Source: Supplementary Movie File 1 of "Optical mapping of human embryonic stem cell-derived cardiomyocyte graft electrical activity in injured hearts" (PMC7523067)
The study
The authors freeze-injure the left ventricle of guinea pigs, later inject human stem cell-derived cardiomyocytes carrying the calcium sensor GCaMP3, and two weeks later image the hearts ex vivo, perfused and with motion stopped by blebbistatin.

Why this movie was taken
To map activity in graft tissue (H7 line, per the caption). Left: still image; white dashes probably mark the cryoinjury, blue and red outlines probably graft regions (not explained). Middle: GCaMP3, present only in graft cells, rises with calcium. Right: di-2-ANEPEQ, a voltage dye that stains host and graft. Apex right, base left. The caption gives one-tenth speed and describes only a GCaMP3 map, black resting to white depolarized; the frames show a blue GCaMP3 map plus a voltage panel, so the match and colour scales are unsure. Camera field about 2.3 cm; no clock or scale bar.

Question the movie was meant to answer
Where does activity start in the graft, which way does it spread, and how do successive beats compare?

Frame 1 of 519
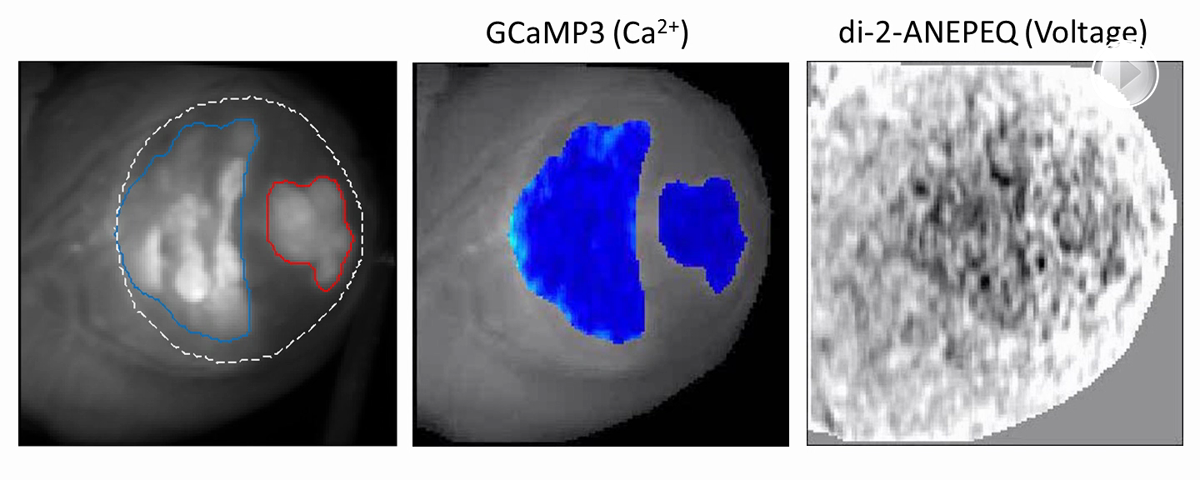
The tissue is a guinea pig left ventricle whose frozen patch has become scar, with human cardiomyocytes now living inside it as two apparent islands: a large graft on the basal side and a smaller one near the apex, separated by a gap. In working myocardium, depolarization passes from cell to cell through gap junctions and opens L-type calcium channels; the calcium that enters triggers further release from the sarcoplasmic reticulum. Blebbistatin blocks myosin, so the cells can cycle voltage and calcium without contracting. GCaMP3 reports calcium in graft cells only, while di-2-ANEPEQ reports voltage in host and graft together. The experiment asks whether each island follows the host, paces itself or stays silent.

At this moment calcium is low through nearly all of both grafts, but higher along the large graft's basal margin and faintly so at one end of it. This could be a transient entering from the basal border or the remnant of one fading; later frames must decide. If brighter means depolarized, the surrounding host is already excited, while the injured region is patchy and lower, as expected where scar leaves little excitable muscle and a weak, noisy dye signal. That pairing would fit host activation reaching the large graft, but one frame cannot show coupling.

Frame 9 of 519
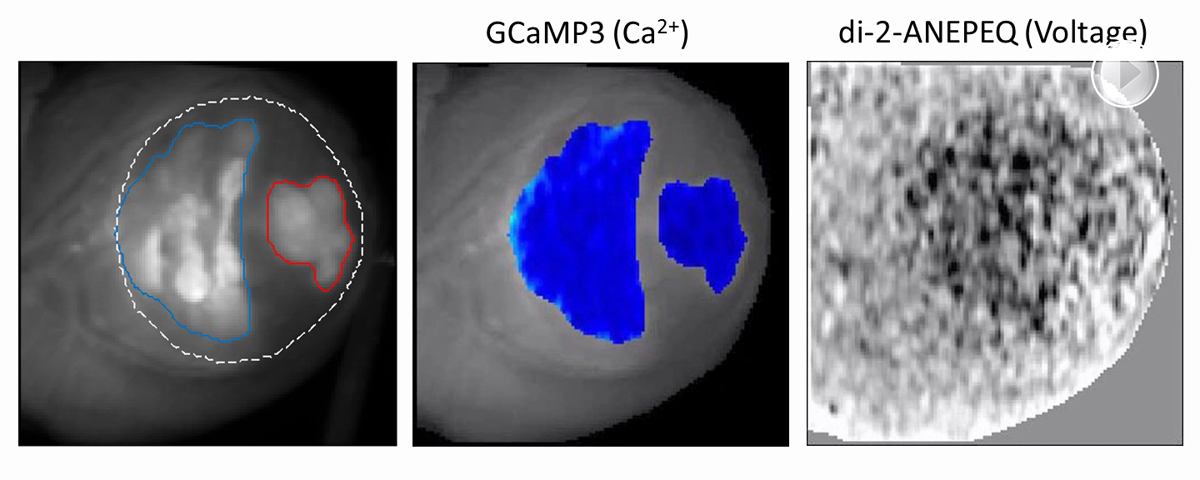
The graft cells stay near resting calcium over this interval. The large graft's basal rim keeps about the same modest GCaMP3 elevation, or slightly less, and nothing spreads inward, while the small graft stays uniformly low. An arriving action potential should trigger release from the sarcoplasmic reticulum and carry the signal into neighbouring coupled cells, so the stationary rim fits the tail of an earlier transient, with SERCA and the sodium-calcium exchanger clearing the last calcium, or a fixed offset from normalization. This weakens my earlier suggestion that host activation was reaching the large graft.

The voltage signal, read with brighter as depolarized, drifts lower in the injured region and slightly in the basal host, while the outer margins remain high. That would suit host muscle leaving its plateau as potassium currents begin to outweigh calcium entry, with no new wavefront. The drift is only modestly larger than the speckle, so repolarization is tentative.

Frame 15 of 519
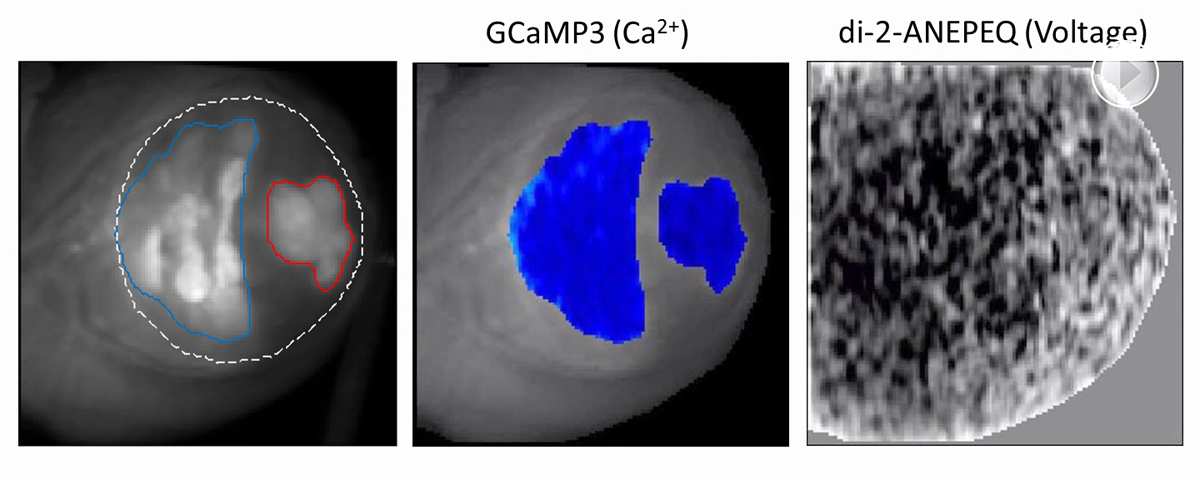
The host ventricle now appears to repolarize broadly, the basal muscle last. With brighter still read as depolarized, the low-voltage zone that sat over the injury expands toward the base over several successive frames, until most basal myocardium reads about as low as the injury and only one basal corner lags; the outer margins dim less. This exceeds the speckle, so it strengthens the earlier tentative reading. The injury already read low while the host was on its plateau, so that earlier deficit still needs weakly signalling or resting tissue to explain it.

A gradual decline suits plateau ending as delayed-rectifier potassium currents take over, and apex-to-base repolarization is known from other guinea pig hearts. If the scale is inverted, this would instead be host activation spreading basally.

GCaMP3 in both grafts stays essentially flat, with the same faint basal rim. Graft calcium transients usually outlast the upstroke considerably, so calcium this low as the host recovers suggests that the grafts did not fire with this host beat, though their timing relative to the host remains untested.

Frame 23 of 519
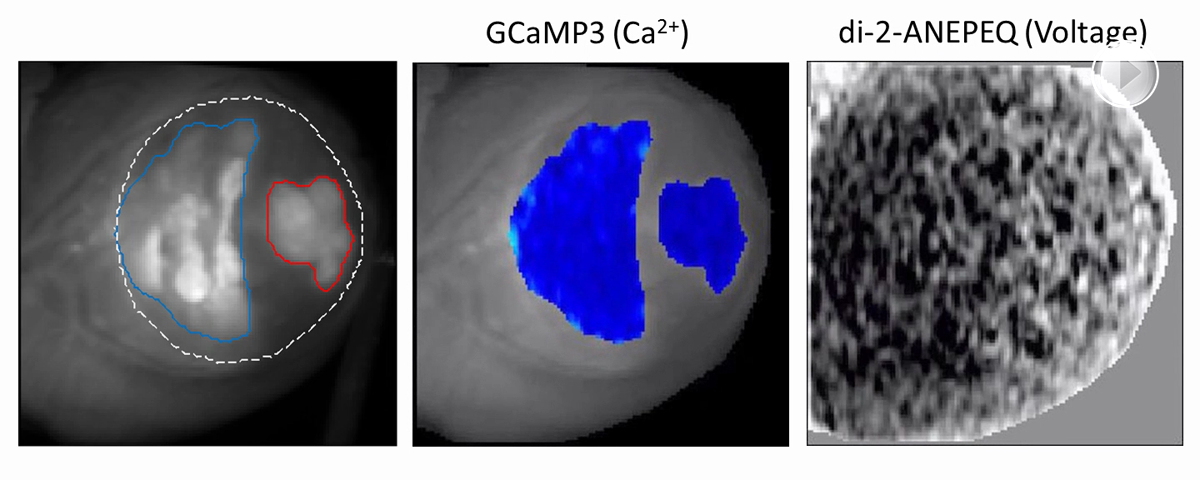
The host ventricle is probably settling into electrical rest, with no new wavefront crossing it. On the same brightness reading, voltage stays lowest toward the base throughout, and the one basal corner that was still partly depolarized keeps falling until it too is low. The injury and the more apical tissue hardly change, as they would if inward-rectifier potassium current were holding repolarized muscle near resting potential. Deep basal lows beside a shallower signal over the injury suggest that thick, intact muscle swings most, although the display's scaling of each region could do the same. The outermost rim stays bright, so there it is more likely an edge effect of normalizing weak dye signal than sustained depolarization.

Both grafts remain quiet. The large graft's basal elevation narrows to a small focus midway along that border, and faint patches flicker at one end without spreading. These could be residual calcium or noise; a pacemaking site would have to brighten progressively and recruit its neighbours.

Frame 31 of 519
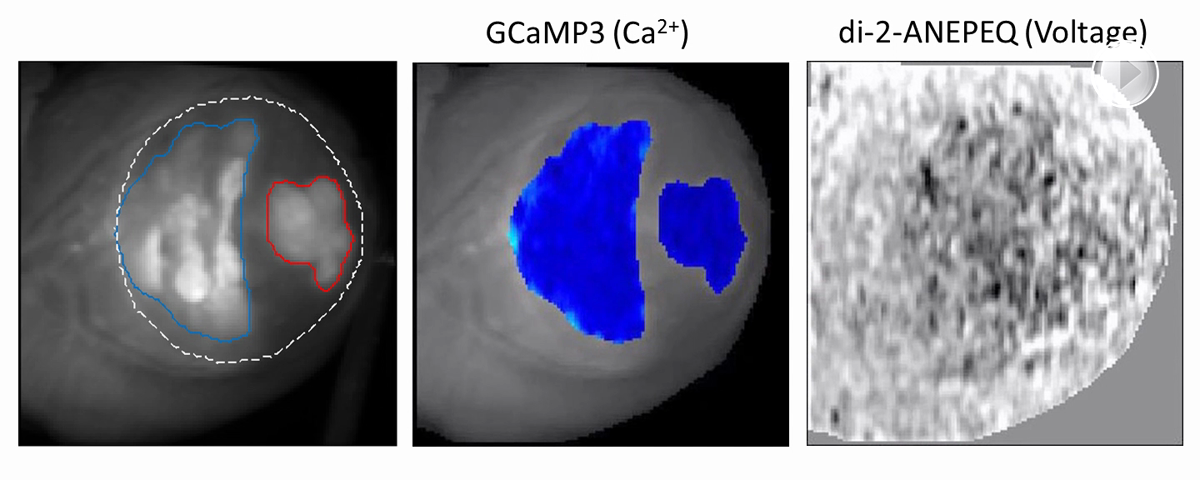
The host ventricle fires a new beat. With brighter read as depolarized, voltage rises first toward the apex and its adjoining margin, then sweeps toward the base within a few frames, with one basal corner last. This far exceeds the speckle. A rapid rise after the slower earlier decline suits sodium-current upstrokes spreading through gap junctions, followed by gradual potassium-driven repolarization, so the inverted scale now looks unlikely. Why the apical side leads, whether pacing or conduction-system breakthrough, cannot be told here.

By the end, the basal host is uniformly high while much of the injury stays mottled and lower, probably because scar contributes little excitable membrane. This resembles the opening pattern, so the movie probably began during a host plateau.

GCaMP3 shows no matching graft transient: the small graft stays flat and the large graft's basal edge gains at most faint patches. Calcium rise and GCaMP3's response lag voltage, so a coupled response could still follow; the next frames test that.

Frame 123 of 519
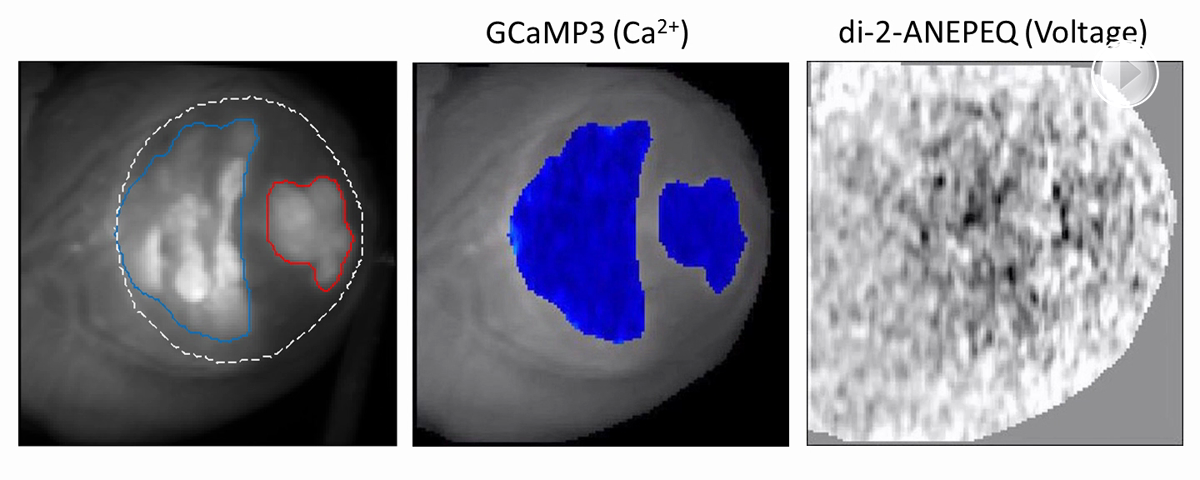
The host ventricle fires three more evenly spaced beats, about 30 frames apart, while both grafts stay silent through all of them. Host voltage holds high for roughly half of each cycle, falls over several frames, stays low across the base and injury, then rises again from the apex and its adjoining margin. The basal side recovers last each time, so the host repeats the same activation route.

GCaMP3 shows no propagating transient in either graft, although three full cycles leave ample room for a delayed calcium response. The large graft's small basal focus waxes and wanes weakly without recruiting its neighbours and ends lower. This argues against one-to-one host-graft coupling here. Scar may interrupt gap-junction contact: in other cryoinjured guinea pig hearts about 40% of such grafts were uncoupled four weeks after injection (PMC4498815). A scale set by larger transients could still hide weak ones.

Voltage over the injury also swings with the host, but by only about half as much as in basal muscle. Surviving host muscle or scattered light probably contributes there, so my earlier emphasis on scar with little excitable membrane was too simple.

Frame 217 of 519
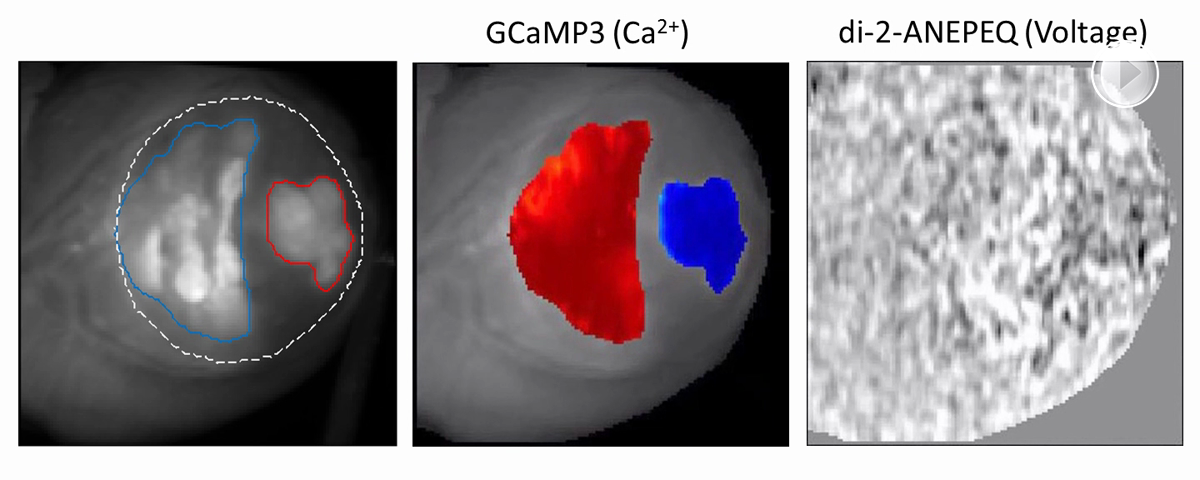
The large graft now fires one long action potential of its own, so the quiet I called silence was probably its diastole. It depolarizes after the host has repolarized and before the next host upstroke. Voltage rises first at about frames 139–141, along an inner strip and at the lateral end nearest the host's early-activating margin, then fills the basal side and reaches the gap-facing corner last, near frame 147. GCaMP3 follows in roughly that order but climbs for about two host cycles, peaking near frame 211; the lateral and basal parts then decline while the gap-facing corner is still filling. Gap junctions probably carry this wave within the graft.

Three host beats pass from apex to base without resetting the graft, whose depolarized island persists through two host repolarizations. The mottled low voltage I attributed to scar was therefore probably resting graft. Voltage rises in a few frames while calcium takes tens, so the island is not GCaMP3 light leaking into the voltage signal. Slow sarcoplasmic reticulum release in immature human cells, plus sluggish GCaMP3, may explain the drawn-out calcium rise.

The small graft does not join. Its facing rim brightens only slightly, in step with the large graft, and could be scattered light.

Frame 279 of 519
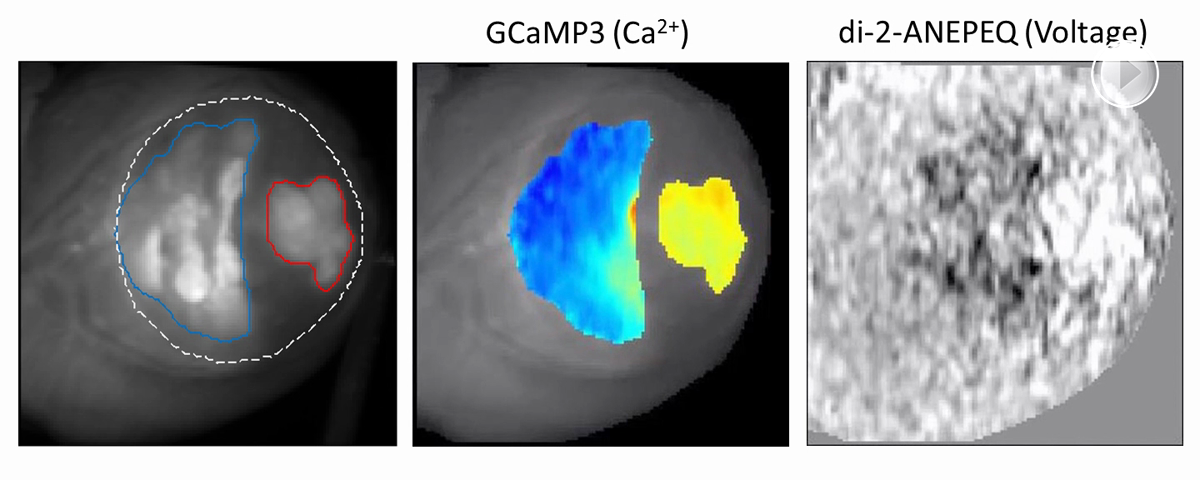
The small graft now fires its own action potential while the large graft recovers, so the islands are activated at different times. Between host beats, small-graft voltage rises near frame 227 at one lateral end on the apical side and fills the island over about 10 frames, the gap-facing part among the last. GCaMP3 then climbs through the rest of the interval, led by the same end. That origin points away from simple conduction straight across the gap, and the delay after the large graft's upstroke, about three host cycles, is very long for conduction. Local pacemaking therefore looks likelier, although a slow roundabout path or a delayed host trigger remains possible with one beat. Voltage stays high while the host repolarizes around it, so this is a prolonged graft action potential.

The large graft repolarizes from its early lateral and basal side, its gap-facing corner last near frame 240. Calcium falls in the same order, as expected if that corner was activated last; SERCA and sodium-calcium exchange probably clear it. A small bright spot persists on the facing margin, perhaps scattered light from the small graft.

The host fires twice more from apex to base without re-exciting the large graft, further evidence against host capture.

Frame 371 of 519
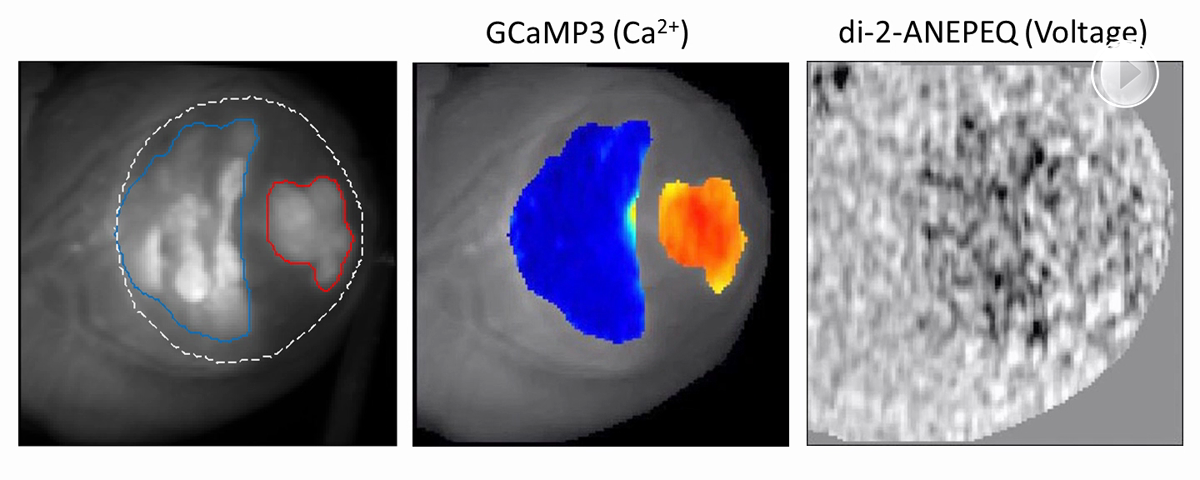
The small graft completes one very long action potential, passes its calcium peak and begins to recover, while the large graft finishes relaxing. GCaMP3 in the small graft keeps climbing to a peak near frame 340, then falls, its basal-side corner and tapered end ahead of the core. Its voltage stays high through further host repolarizations, fading at the tapered end near frame 348 and in the core near frame 358, about four host cycles after its upstroke; it no longer stands out as the next apex-to-base host beat passes. Calcium rises without interruption to a single peak, so this is one firing, not several. Repolarization closes L-type channels and lets SERCA and sodium-calcium exchange dominate, so calcium trails voltage.

The large graft returns to resting calcium and does not fire again, showing neither host capture nor return conduction from the small graft. Its gap-facing spot rises and dims together with the small graft instead of with the rest of its own island, strengthening the scattered-light explanation. Whether the large graft triggered the small one remains open; a repeated fixed delay would favour conduction.

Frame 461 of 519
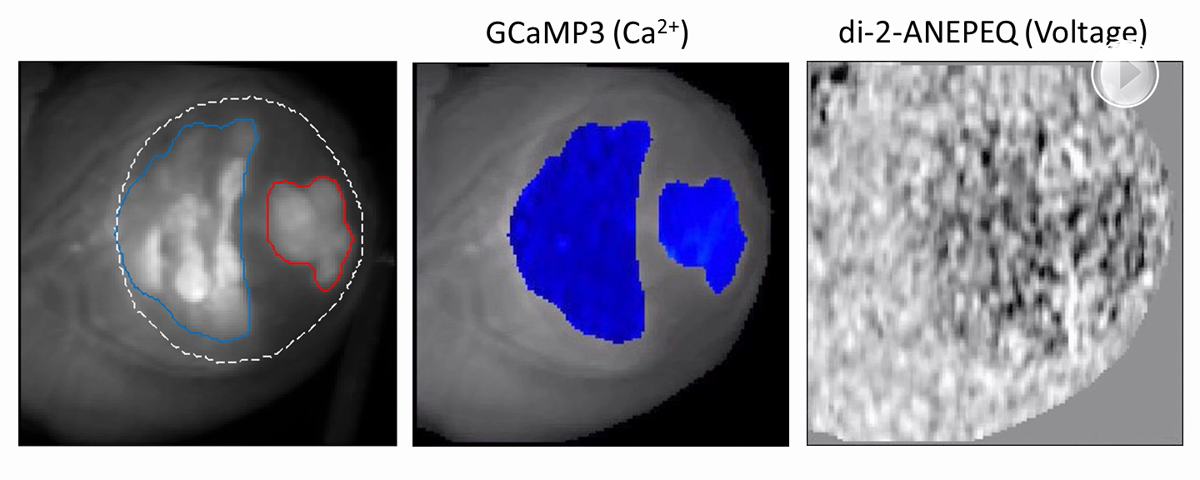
The small graft is finishing calcium removal while the large graft stays in diastole, so both islands approach rest as the host keeps beating. GCaMP3 in the small graft falls steeply at first, then along a slow tail, with no new rise, its core clearing last. It reached half its height near frame 391, about one host cycle after its voltage had recovered. This tail fits SERCA and sodium-calcium exchange removing the remaining calcium, with GCaMP3's own decay adding delay.

Voltage agrees: when the host repolarizes, no depolarized island clearly stands out from the speckle. Three more host beats travel from apex to base, yet neither graft's calcium rises in response, which strengthens the case against host capture.

The large graft has not fired again: its calcium stays near baseline throughout, apart from a faint, brief flicker at its basal edge. One firing in about fifteen host beats makes its rhythm much slower than the host's. Its gap-facing spot fades along with the small graft, supporting scattered light. Without a second graft beat, fixed-delay conduction between islands remains untested.

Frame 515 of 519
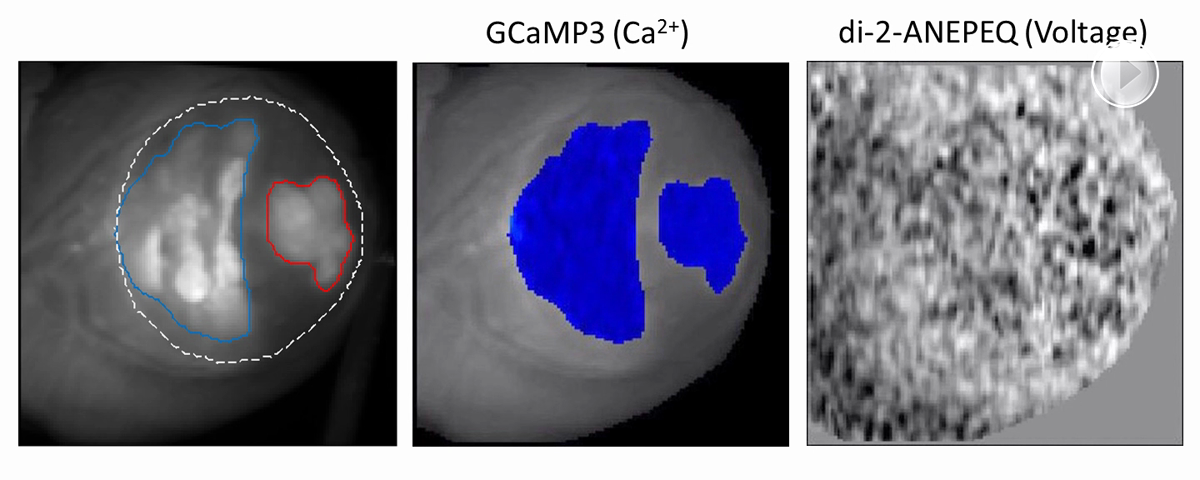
Both grafts are now in diastole together while the host completes another full beat alone and begins the next. The small graft clears its remaining calcium, with GCaMP3 ending uniformly low. Voltage agrees: the injured region stays lower than its surroundings while the host is depolarized, and no bright island remains when the host repolarizes. Host voltage drops steeply across the field, stays low, then rises again; the recording stops partway through that last upstroke, with the apical side and adjoining margin already high and the basal corner still low, which fits the same apex-to-base route. Neither graft answers the completed beat with a calcium transient, so host capture remains unsupported.

Calcium rises slightly along the large graft's basal rim, then begins to subside without spreading. Similar weak flickers came and went at this edge earlier, and the wave's first voltage rise lay along an inner strip and one lateral end instead of at this basal focus. Edge noise where the graft is thin, or scattered light, is therefore likelier than diastolic calcium cycling at a pacemaker site. The graft had not fired again when the recording ended, so its cycle length stays unknown.

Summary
The host ventricle and two human grafts behaved as separate excitable tissues. Blebbistatin stopped contraction while voltage and calcium continued to cycle. The host fired every 30.4 frames with almost no variation, about 17 cycles, with no pause or reset. Each host depolarization ran from the apex and its adjoining margin to the base, and repolarization ended at the base.

Each graft fired once. The large graft was quiet until about frame 139, depolarized by 147, repolarized at about 211–241 and reached its calcium peak near 211. The small graft depolarized at about 227–237, reached its calcium peak near 342 and repolarized at about 348–358. Both were at rest by 515. Both upstrokes fell between host beats, and voltage rose much faster than calcium, so these were real graft action potentials and not leaked GCaMP3 light. Gap junctions probably carried activity within each graft, with SERCA and sodium-calcium exchange clearing calcium afterward. Scar or poor junctional contact probably isolated both from the host; about 40% of grafts were uncoupled at four weeks in other cryoinjured guinea pig hearts (PMC4498815).

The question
Mostly answered for one beat. The large graft's activity began along an inner strip and at the lateral end nearest the host's early-activating margin, then filled the basal side and reached the gap-facing corner last, about 8 frames later. Calcium rise, repolarization and calcium decline kept roughly this order. The small graft began at its apical-side lateral end and filled toward its gap-facing side in about 10 frames, although it is smaller, so its wave was slower. The exact starting point inside each graft is limited by speckle. Successive beats cannot be compared within a graft, because the movie contains only one firing of each. Successive host beats were alike, and neither graft followed the host one-to-one.

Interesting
First, the small graft fired about 91 frames, or three host cycles, after the large one, and it started away from the gap. Both points favour separate pacemakers over direct conduction across the gap. Yet the two upstrokes came at the same point in the host cycle, about 0.7 of the way through, so a rare, delayed host trigger or chance are both possible. I am confident of the order and sites, not the cause. Pacing the large graft, changing the host rate, recording many beats and cutting the gap would separate them.

Second, the graft action potentials were very long. Measured between half-rise and half-fall, the large graft stayed depolarized for about 79 frames and the small one for about 123, against about 15 in the host. Immature cells with weak repolarizing potassium current could do this, helped by their very slow firing. I am confident of the prolongation, less so of its cause. Microelectrode recording with potassium-channel blockers and pacing at matched rates would test it, with controls for blebbistatin and temperature.

Third, calcium trailed voltage by a large margin in both grafts: half-rise came about 22 and 36 frames later, and half-fall about 32 and 36. Slow sarcoplasmic reticulum release, slow removal and GCaMP3's own kinetics could each contribute, as could temporal filtering of the map. A faster calcium dye, ryanodine and thapsigargin would separate them. The large graft's flickering basal rim, by contrast, is more likely edge noise than a pacemaker, because voltage did not start at that focus.

